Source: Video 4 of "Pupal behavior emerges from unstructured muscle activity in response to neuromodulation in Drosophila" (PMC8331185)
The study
The authors image calcium in the body-wall muscles of intact Drosophila pupae inside the puparium, at single-muscle resolution, to describe the behaviour around pupal ecdysis, and test what neuromodulatory neurons do in it.

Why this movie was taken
It is part of the basic description of unmanipulated animals. It shows the period the authors label P0, before the first ecdysis phase (P1). All muscles express the calcium sensor GCaMP6s (hlk>GCaMP6s; grey, brighter when calcium rises). Single panel, lateral view, so dorsal, lateral and ventral muscles of one side are seen; muscles of the opposite side are largely hidden. The puparium was made transparent with thiodiethanol and filmed on an epifluorescence stereomicroscope. Movies were generally background-subtracted and contrast-enhanced. The white outline is not explained. The caption gives 2 Hz sampling, played at 10 fps; the printed clock runs from 00:00:00 to 00:15:05, apparently h:min:s, which does not fit 2 Hz with about 454 distinct frames, so the true time scale is unsure. Scale bar 250 µm.

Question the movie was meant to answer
Which muscles show calcium activity during P0, when and where, and how is that activity arranged across the body and over time?

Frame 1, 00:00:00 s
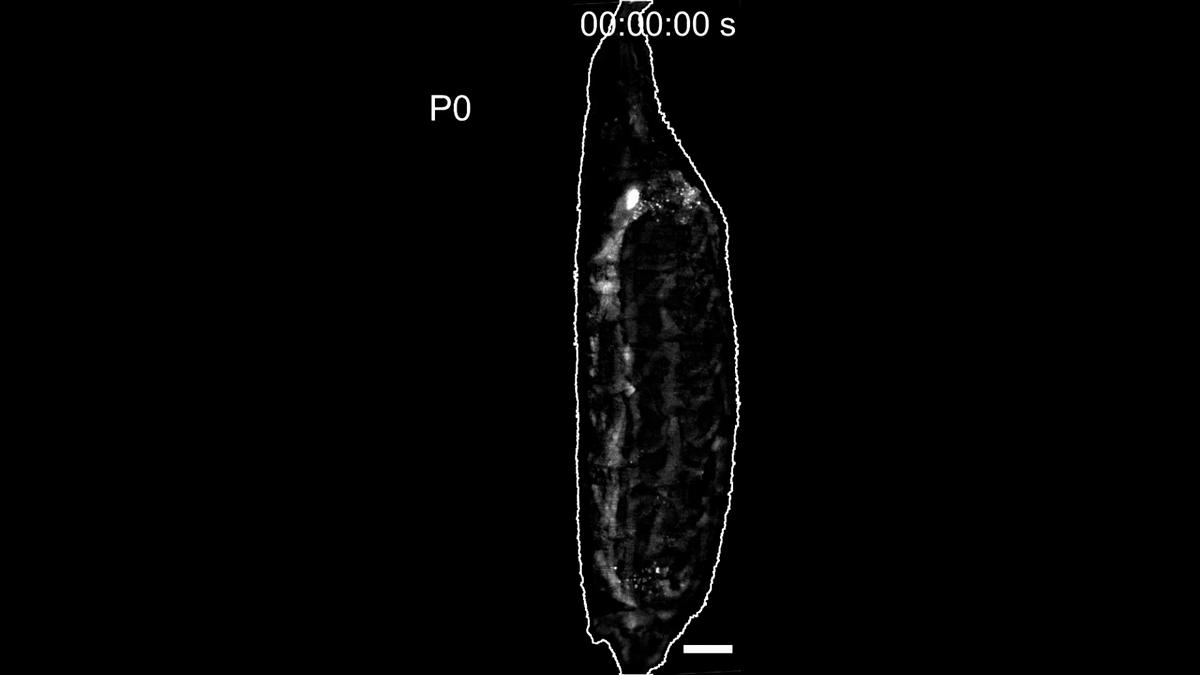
The animal is a *Drosophila* pupa still enclosed in its puparium, moving its body wall with segmentally repeated muscles: longitudinal fibres that shorten the body along its dorsal and ventral sides, and lateral transverse fibres that squeeze its girth. Many are larval muscles retained into metamorphosis. Motor neurons excite each fibre with glutamate; depolarisation admits calcium, which drives contraction and brightens GCaMP6s. From other work, ecdysis-triggering hormone later recruits peptidergic neurons that impose the patterned ecdysis movements, culminating in head eversion. This movie asks what the muscles do before that program starts: whether they are silent, sporadically active, or already coordinated across segments.

At this moment no body-wide contraction is evident. Most lateral fibres are dim, close to resting fluorescence, while a chain of longitudinal fibres along one flank is moderately brighter, with a few hot patches and one intense spot at its presumed anterior end. A single frame cannot tell active fibres from ones with more sensor or more overlap in this side view, so brightening and fading must decide. The bright specks at both body ends do not look like fibres; they are possibly debris or cells from tissue being remodelled.

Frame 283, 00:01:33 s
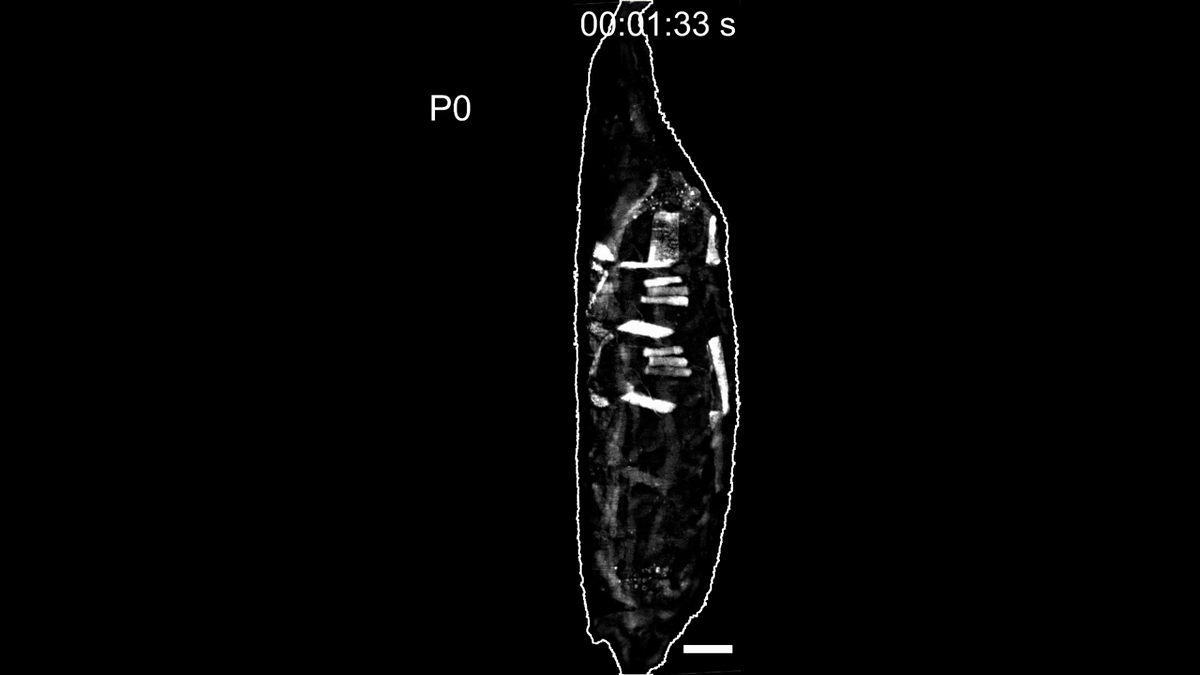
The muscles open with a coordinated wave, fall back to scattered firing, then start a regional burst. From about 0:05, transverse fibres and large slanted fibres in two posterior-to-mid-body segments saturate. Within about 4 s a slanted fibre and a weak transverse trio farther forward light as the rear sets dim, and plate-like muscles at the front ignite. Activity shared by homologous fibres implies central drive, here travelling forward.

From 0:20 to 1:25 mostly one or a few fibres fire: members of the dim chain (0:27), a squat posterior fibre (0:40), front transverse and longitudinal fibres (0:50–0:57), and one mid-body oblique fibre with faint transverse partners (1:17). Isolated motor neuron firing, or excitability intrinsic to the fibre, could produce this. The compact anterior spot darkens by about 0:22 and relights by 1:07, as expected of active muscle; the steady glow of the chain is probably baseline.

The burst at 1:28–1:33 begins in an anterior segment and spreads backward: that segment's slanted fibre saturates by 1:30, and the mid-body slanted fibre and transverse trio follow about 2 s later, with longitudinal fibres on the presumed dorsal flank, opposite the chain. The posterior half stays mostly dim, so both recruitment and direction can vary.

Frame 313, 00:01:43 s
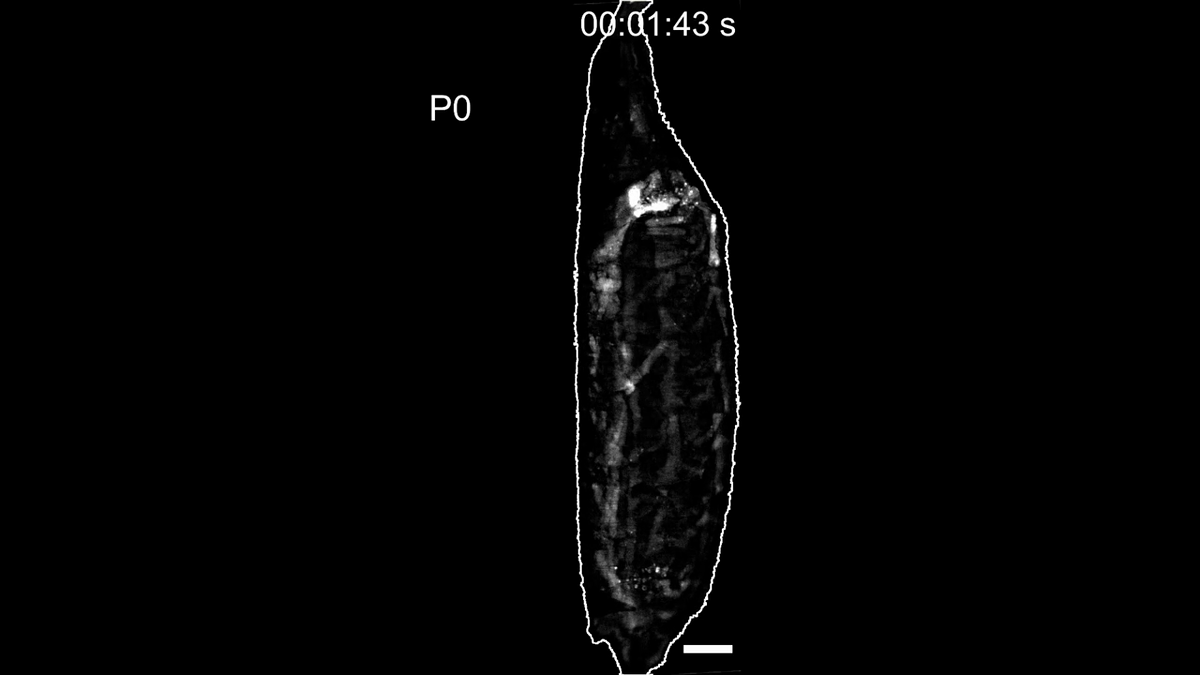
The burst is not a simultaneous twitch: having spread backward to the mid-body as it began, it now switches off from the rear and its activity moves forward. The rear trio of transverse fibres dims first, the trio ahead of it follows, and a third trio further forward brightens around 1:36–1:40 as they fade. By 1:43 calcium remains high mainly in muscles at the front of the body. Onset and switch-off therefore run in opposite directions between segments, so a single travelling wave does not describe this burst.

Fibre types also fire in order. As the rear transverse trio and its slanted partner dim, an oblique fibre of opposite tilt in that segment peaks (about 1:36–1:38), with a weaker counterpart one segment forward. Longitudinal fibres along the presumed dorsal flank are recruited into a four-segment row by 1:35, then fade, the foremost last. Probably central circuits delay motor pools between fibre types, and hold anterior pools active for longer; slow GCaMP6s decay may exaggerate overlap. The posterior half stays near baseline, so this burst is confined to the anterior body and mid-body.

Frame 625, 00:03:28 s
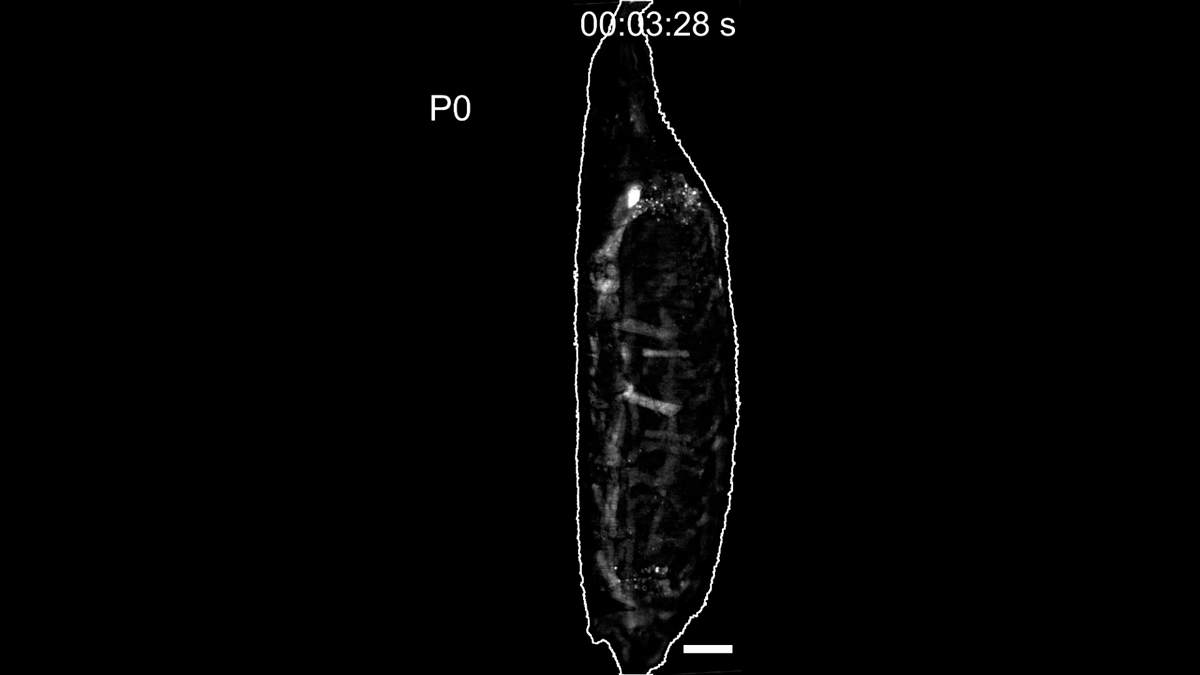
The muscles rest and then fire two more multisegment bursts within a minute, so P0 activity is intermittent but coordinated more often than isolated flashes suggest. The front plates saturate as the last burst ends (1:45–1:57), and almost all fibres are quiet by 2:02. From 2:08 three mid-body and anterior segments activate transverse and slanted fibres, starting with one transverse fibre at the rear; they switch off from the rear by 2:17, and two dorsal-flank fibres of the foremost segment fire last (2:15–2:22). No lateral oblique phase follows.

From 2:40 a wave starts near the tail. A posterior transverse trio and two slanted fibres saturate, and slanted fibres one, two and three segments farther forward follow in turn by about 2:48. Two anterior oblique fibres peak at 2:50–2:53 with a dorsal-flank longitudinal row, and a front plate fires at 2:57. The anterior transverse sets hardly respond, so slanted and oblique fibres can carry a wave without them; central circuits probably recruit each motor pool separately.

Single posterior and front fibres and the front plates then fire (3:03–3:22). At 3:28 slanted and transverse fibres begin to rise weakly in mid-body segments, while the compact anterior muscle is lit again.

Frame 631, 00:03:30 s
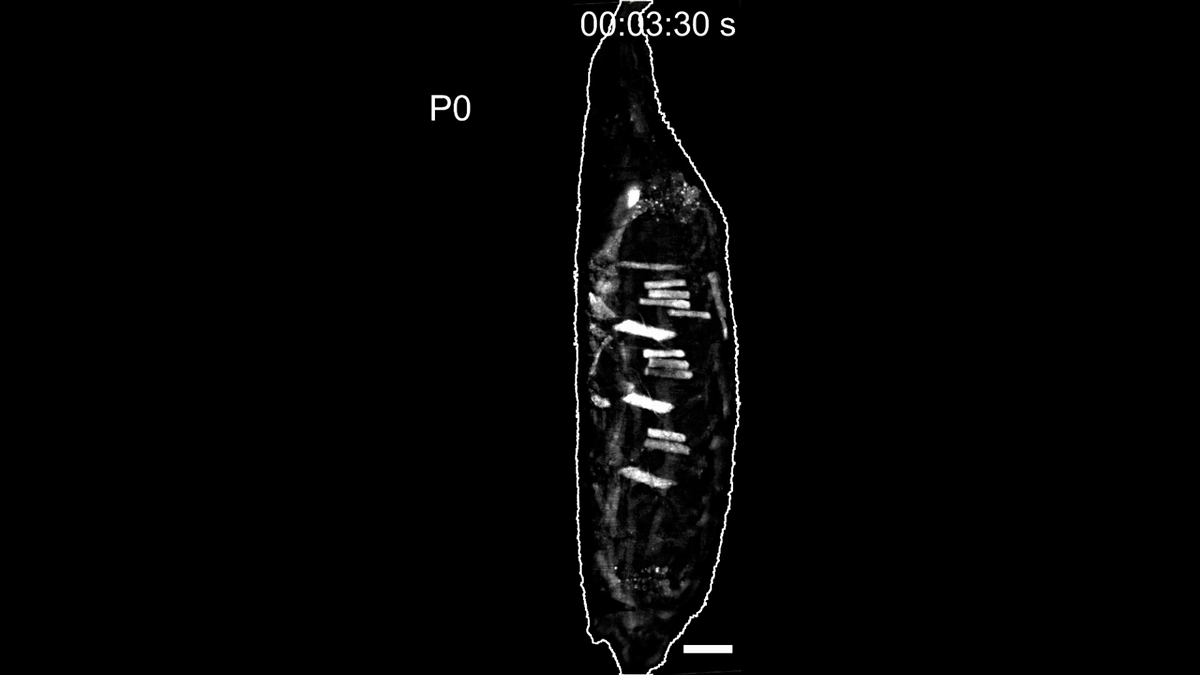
The muscles launch a new coordinated burst: within about 2 s on the printed clock, three neighbouring anterior to mid-body segments strongly activate their lateral transverse fibres together with the large slanted fibre behind each set. The weak activity at 3:28 was its start. The middle segment's slanted fibre led, and the rearmost set is still dimmer, so this onset is nearly synchronous and shows no forward progression yet.

Several transverse fibres and the middle slanted fibre look shorter than before, so the calcium rise is coupled to contraction that probably squeezes the body's girth. A longer transverse fibre further forward and short fibres on both flanks join in, but the long longitudinal chain and posterior half stay near baseline.

Much the same fibre set opened the bursts at 1:33 and 2:10, although the first spread backward and the second mildly forward. A central circuit probably drives these homologous motor pools together, repeatedly, with timing between segments that varies from burst to burst.

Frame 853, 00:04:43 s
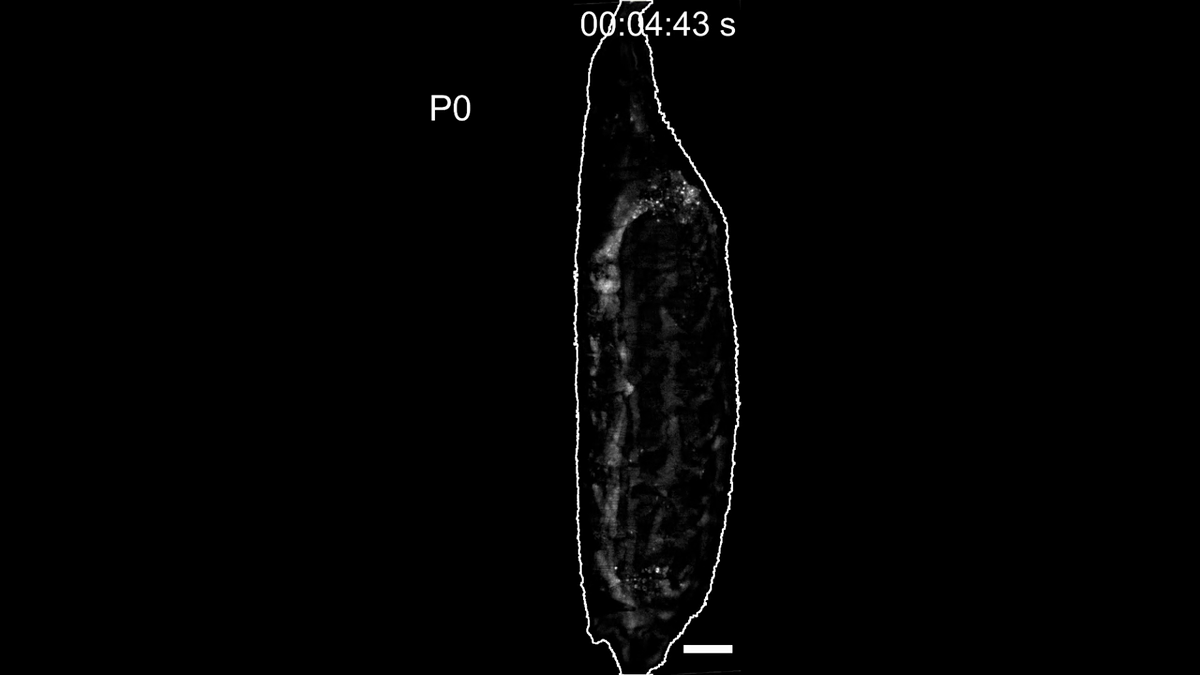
The burst hands over from girth-squeezing fibres to fibres of the presumed dorsal flank, then ends. The transverse and slanted sets, which rose almost together, switch off from rear to front between about 3:31 and 3:36, while dorsal-flank longitudinal fibres stay lit in two segments until about 3:40. Broad oblique fibres beside them then light in three segments, the middle one first and its neighbours both about 2 s later, so this late group does not travel forward. They are not the steep lateral oblique fibres that followed earlier bursts, which stay dark here. Probably central circuits excite these motor pools in sequence, with a choice of late pools.

Local firing follows. A front fibre joins the compact anterior muscle (3:45–3:53), and one fibre of the dim chain fires alone at mid-body (3:50–3:55), showing that the chain contains excitable muscle seen near rest. At 4:10–4:17 several front transverse fibres, an arched fibre and a dorsal-flank oblique fibre fire together while everything behind is silent, so the front muscles can act as a local group without a wave. A single oblique fibre on the dim-chain flank lights around 4:25–4:33, and by 4:43 all are near baseline.

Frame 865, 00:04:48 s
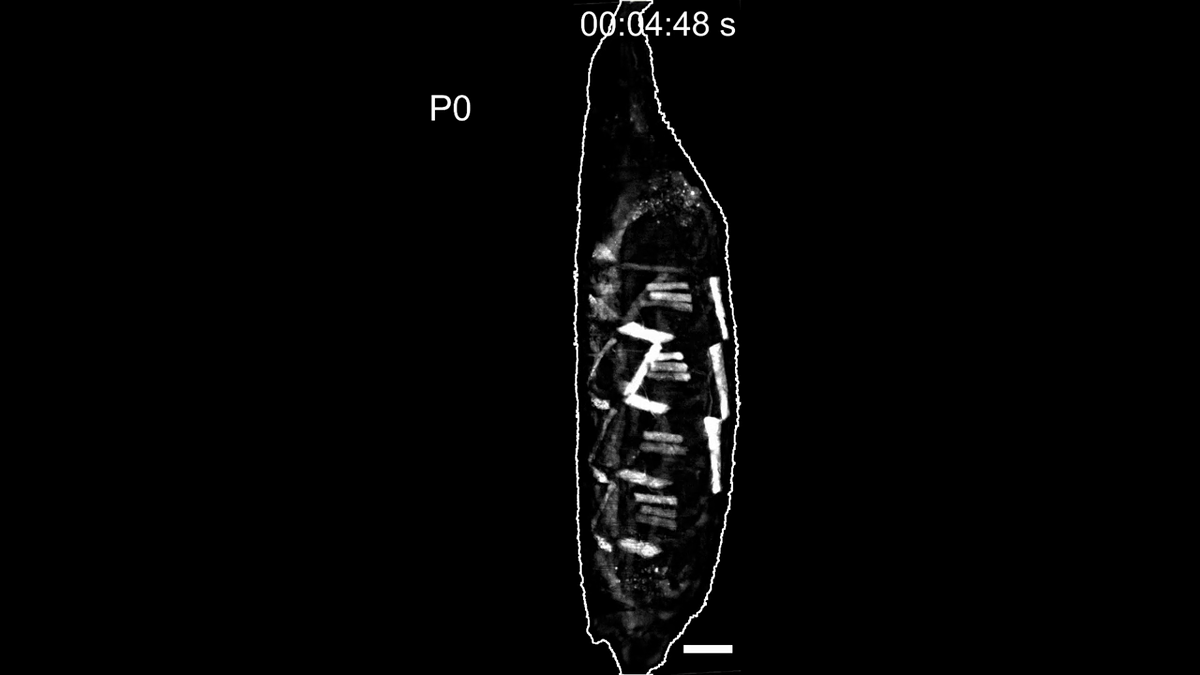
The muscles fire another burst from the posterior body, and it travels mainly forward within about 5 s on the printed clock. By 4:45 transverse fibres in two mid-to-posterior segments and two slanted fibres are active, while the next segment forward has one faint transverse fibre. By 4:46 those rear sets peak and slanted fibres are lit in four segments; the rearmost lagged its neighbour ahead, so the start is not strictly at the tail. By 4:48 the rear sets fade as the foremost trio brightens. Unlike the wave at 2:40, this one recruits transverse sets along its whole path.

The rear transverse fibres shorten at peak calcium and lengthen as it falls, consistent with local squeezing followed by relaxation. A strong oblique fibre then fires in an anterior segment, and longitudinal fibres on the flank opposite the dim chain light from mid-body forward.

This supports a central circuit that delays motor pools between segments and fibre types.

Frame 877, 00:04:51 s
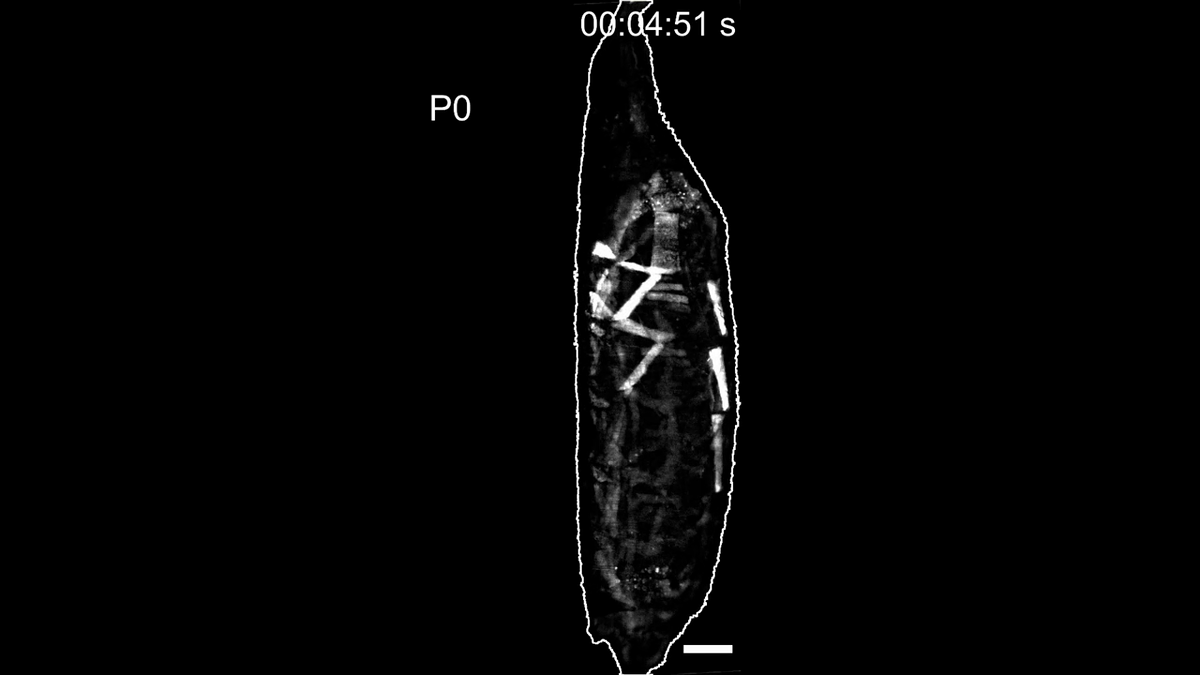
The wave reaches the front of the body and the muscles behind it switch off. By 4:50 the posterior transverse and slanted fibres are near baseline, while the foremost transverse pair peaks and the thin slanted fibre ahead of it lights strongly. Oblique fibres follow the same forward path: the mid-body one, saturated at 4:48, fades by 4:51 as its homologue one segment forward reaches full brightness and that segment's transverse fibres dim. This repeats the transverse-then-oblique order in two adjacent segments, supporting delays between motor pools; no oblique phase is visible in the posterior segments.

Longitudinal fibres opposite the dim chain outlast the transverse ones. The rearmost fades first, while the middle one stays bright and shortens, so that segment is probably being pulled shorter after its girth squeeze. A short muscle on the dim-chain flank, level with the thin slanted fibre, saturates, while the compact anterior muscle that was bright at the start of the movie stays dark. A broad, faintly banded structure at the front appears at 4:51, possibly another muscle joining last. Many fibres dim within about 2 s on the clock, so slow GCaMP6s decay alone does not explain the longitudinal persistence.

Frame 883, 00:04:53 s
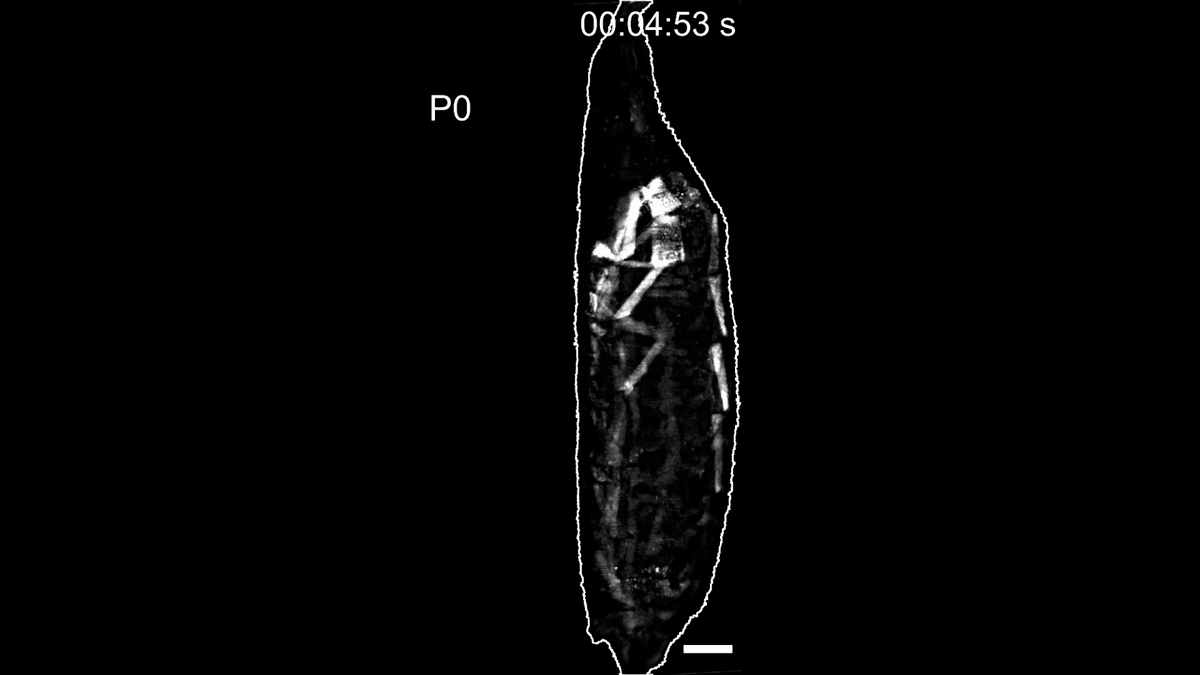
The wave ends in the foremost muscles, which fire last and hardest while everything behind them relaxes. In about 2 s, thick longitudinal or slightly oblique fibres at the front of the dim-chain flank go from faint to saturated. The broad banded structure brightens too, together with a second plate just ahead of it, and it becomes shorter and wider. This settles my tentative reading at 4:51: it is muscle and is contracting. The round dark spots within it are possibly nuclei or overlying cells.

Meanwhile the thin slanted fibre and the foremost transverse set dim sharply, and both oblique fibres fade, the mid-body one further along. On the presumed dorsal flank, opposite the chain, a longitudinal fibre ahead of the earlier row starts to light as those behind it dim, so that row also progresses forward. Probably the central circuit reaches the most anterior motor pools last, pulling the front tissue backward, although the effect on the whole body is not visible here.

